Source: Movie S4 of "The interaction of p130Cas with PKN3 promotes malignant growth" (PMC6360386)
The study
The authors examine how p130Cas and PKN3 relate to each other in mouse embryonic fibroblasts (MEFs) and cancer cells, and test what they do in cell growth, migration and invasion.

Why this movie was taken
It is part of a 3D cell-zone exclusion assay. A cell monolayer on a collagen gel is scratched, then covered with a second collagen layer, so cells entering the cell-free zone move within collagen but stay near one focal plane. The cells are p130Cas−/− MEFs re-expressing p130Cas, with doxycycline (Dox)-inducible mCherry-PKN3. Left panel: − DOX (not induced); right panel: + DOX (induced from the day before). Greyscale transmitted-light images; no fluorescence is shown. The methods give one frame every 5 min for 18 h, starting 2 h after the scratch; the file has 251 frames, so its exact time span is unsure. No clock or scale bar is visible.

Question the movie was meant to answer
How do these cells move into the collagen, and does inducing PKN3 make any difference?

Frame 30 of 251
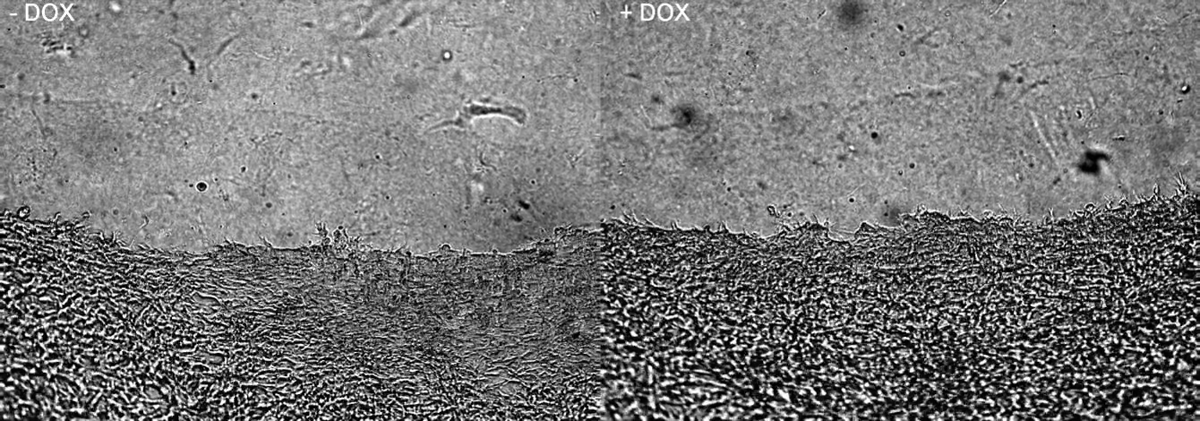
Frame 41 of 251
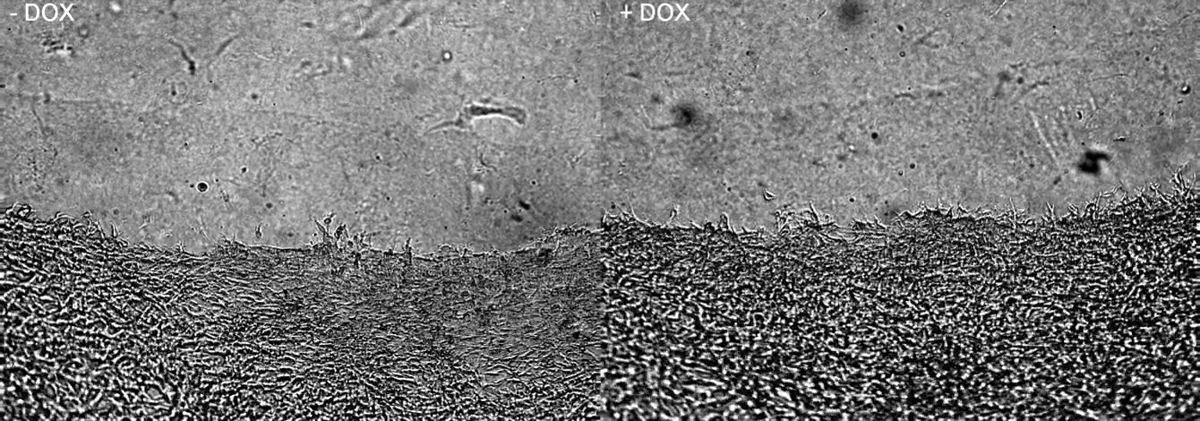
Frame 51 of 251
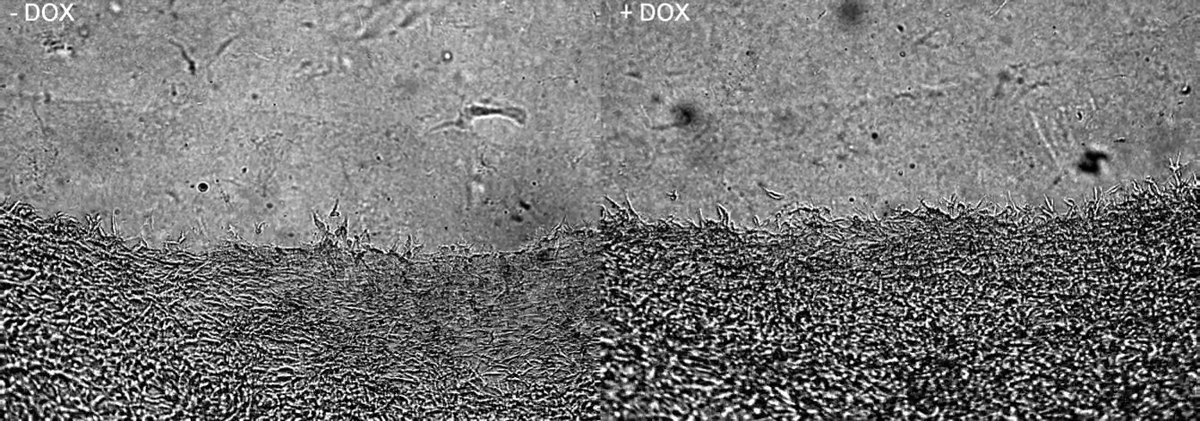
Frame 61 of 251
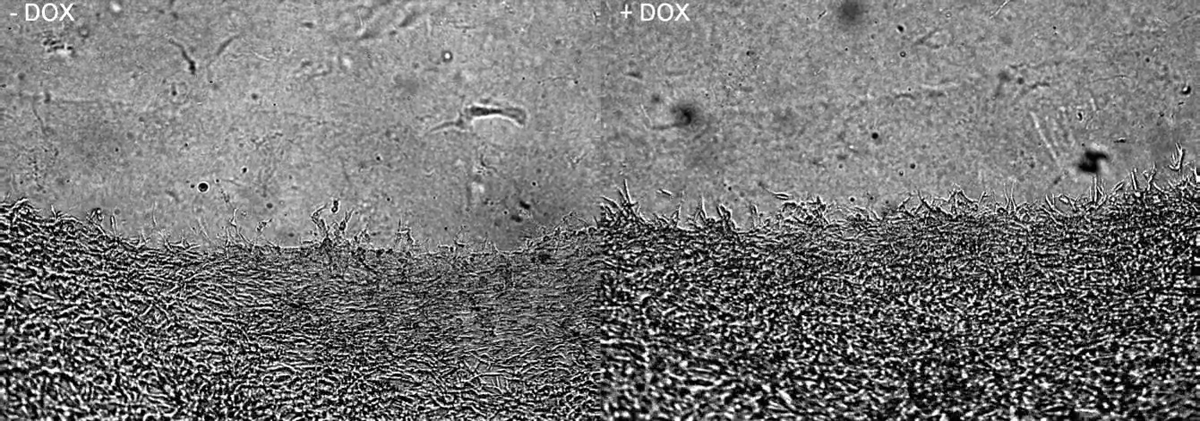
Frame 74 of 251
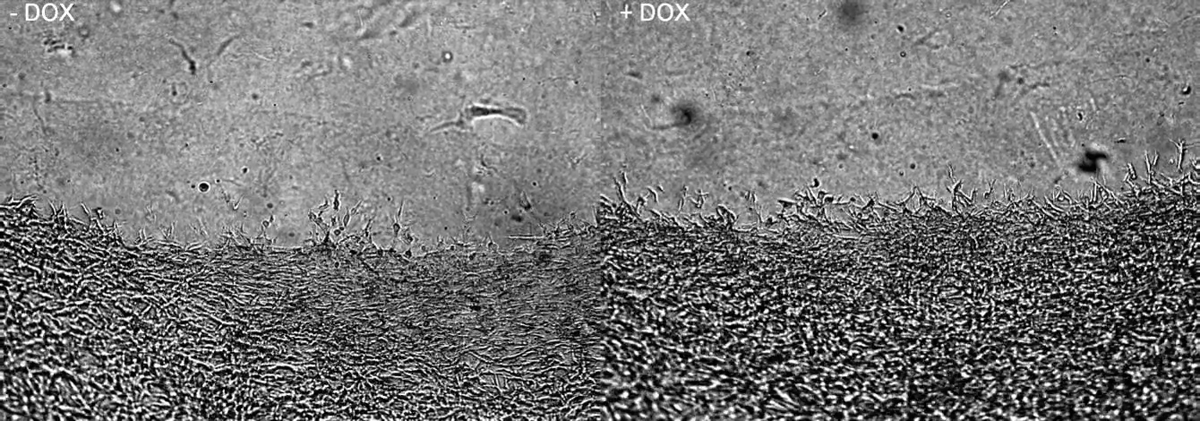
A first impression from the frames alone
The induced advantage looks more like an earlier start than a higher sustained rate. Earlier measurements from this movie put the induced cover at frame 61 level with the uninduced cover at about frames 110 to 115. The cover ratio then falls from roughly three- to fivefold near frame 90 to about twofold at the end. The frames agree: induced cells form a broad fringe by frames 61 to 90, while uninduced cells fill in theirs later and late net gains on the induced side are small. A shrinking ratio fits two curves offset in time, or a saturating induced population, better than a constant multiplication of invasion speed. PKN3 might therefore help more front cells commit to entry early rather than make committed cells move faster. An endpoint measurement would miss this. Unequal starting edges could also produce a time offset.

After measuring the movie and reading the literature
Induced cells start earlier and also advance faster
In one pair of recordings, cells making extra PKN3 entered the collagen sooner than uninduced cells, but their front also gained more ground after entry, so a head start alone does not explain their lead.

A cell leaving a sheet for collagen must first enter and then crawl. The first reader proposed that PKN3 speeds entry rather than crawling, because the induced lead in cover shrinks with time. The decisive tests, replicate fields and clean single-cell speeds, are not available: there is one field per condition, and my speed measurements were inconclusive.

The raw pattern is there. All 24 induced margin blocks advance 15 px before the median uninduced block (frame 48 against 74; 21-24 of 24 over 12 settings), and the cover ratio falls from 2.4-3.8 at frame 90 to 1.5-2.5 at frame 230. A simple head start, however, predicts a constant time separation. It grows instead, from about 12 to 136 frames, at 5 of 5 thresholds, and a pure shift is the worst of three simple models.

Why then does the ratio fall? Cover within 30 px of the induced margin is full by frame 90, while the outer band keeps filling. Total cover saturates; invasion does not.

I then timed each block from its own onset. For 20 frames both sides advanced equally, in 12 of 12 settings. By 60 frames the induced front had gained more in 11 of 12 settings, and by 100 frames in 9 of 12 (50.9 against 31.5 px at the main one). A 26-frame head start explains perhaps 5-9 px of the final 29.5 px gap (inference). Cell speeds lean the same way (ratio 1.25-1.7), but strict versions overlap, and late front slopes overlap too. One uniform speed-up fits the front nearly as well as shift plus amplitude, so even the earlier start might be rate.

The p130Cas-null control warns against reading much into onset. There too the + panel has twofold more cover and an 8-25 frame lead near the margin, though not at 25 px; advance at 100 frames differs in 0 of 6 settings, at 60 frames in 2 of 6. The paper reports no velocity effect in those cells. Wells, optics or edges therefore contribute. In the main movie the uninduced sheet begins with many rounded cells behind its edge.

The paper already reports that induced cells are faster and go farther (Fig. 6C-E), with no effect in MDA-MB-231 (Fig. S5D). It does not analyse onset. That onset and rate are separable is known in spheroids (PMC11665421). What remains is a caution: cover saturates, and entry lag needs its own measure in replicates. A PKN3 effect on entry is unproven.

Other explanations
1. EARLIER START ONLY (first reader). For: onset earlier in 24 of 24 blocks; equal first 20 frames after onset in 12 of 12 settings; late slopes and strict cell speeds overlap. Against: widening offset, poor shift fit, larger advance 60 frames after onset in 11 of 12 settings. About 15%.

2. UNIFORM SPEED-UP, no separate onset effect. For: one time-stretch (x2.25, residual 0.015) fits the front almost as well as shift plus amplitude (0.012), and a faster process reaches any onset mark sooner. Against: equal first 20 post-onset frames. About 35% as the whole story; it overlaps the best explanation and cannot be separated in one field.

3. WELL, EDGE OR OPTICAL DIFFERENCE. For: the uninduced sheet starts with many rounded cells behind its edge; two microscopes were used; cell contrast is higher in +; the null control shows twofold more cover and an 8-25 frame earlier onset near the margin in +. Against: contrast-scaled thresholds keep the S4 lead (12.5-37.5 frames); the induced front leads in 3 of 3 margin thirds at 6 of 6 times; the control lacks the lead at 25 px. About 50% as a substantial part of the onset difference.

4. SATURATION OF COVER. Seen directly; explains the shrinking ratio, not the early lead.

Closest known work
- PMC6360386 (source; opened). Same: same movies, induced cells faster and farther. Differs: velocity and distance only; no onset or time-course analysis in 3D.
- PMC11665421 (nearest outside paper; passages opened). Same: onset time and expansion rate of collagen invasion are measured separately and respond to different factors. Differs: tumour spheroids, no PKN3 or p130Cas. It was matrix porosity and vimentin that tracked onset.
- PMC2956669 (title and abstract opening only). p130Cas promotes migration of Cas-/- MEFs; no PKN3 mentioned.
- Unsal-Kacmaz et al. (PKN3-RhoC), seen only as an abstract inside the supplement: overexpressed PKN3 increases invasiveness.
- Van Troys et al. 2018, the assay source, was not found and not read. A last search found no PKN3 or p130Cas onset paper.
Left as new: only the unreplicated entry-lag difference in this field pair.

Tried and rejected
- Cover by subtracting an early background: rejected, because blank areas gave 6-18% false cover in S4 and up to 36% in S5. Replaced by local contrast above blank noise with static debris masked; far-field false cover was then 0.6% or less.
- 'Half-peak' thresholds in S5 fell into noise.
- Topmost-pixel front was jumpy; replaced by time-filtered 24-px blocks.
- Linked tracks: few, partly debris; S5+ tracks (median 0.02 px/frame) are mostly static objects, so the S5 speed p-values, which favour the uninduced side, are not trusted.
- Patch-correlation speed: debris floor 0.003-0.007 px/frame, but the S4 difference weakened under stricter exclusion.
- Detached-object counts not clearly different (26 against 19 at frame 230; 17 against 20 at 210); merged clumps are excluded in the denser panel.
- My first statement that the S5 control shows equal advance after onset was too strong: 2 of 6 settings favour + at 60 frames.
- No µm conversion, as the movie has no scale bar.

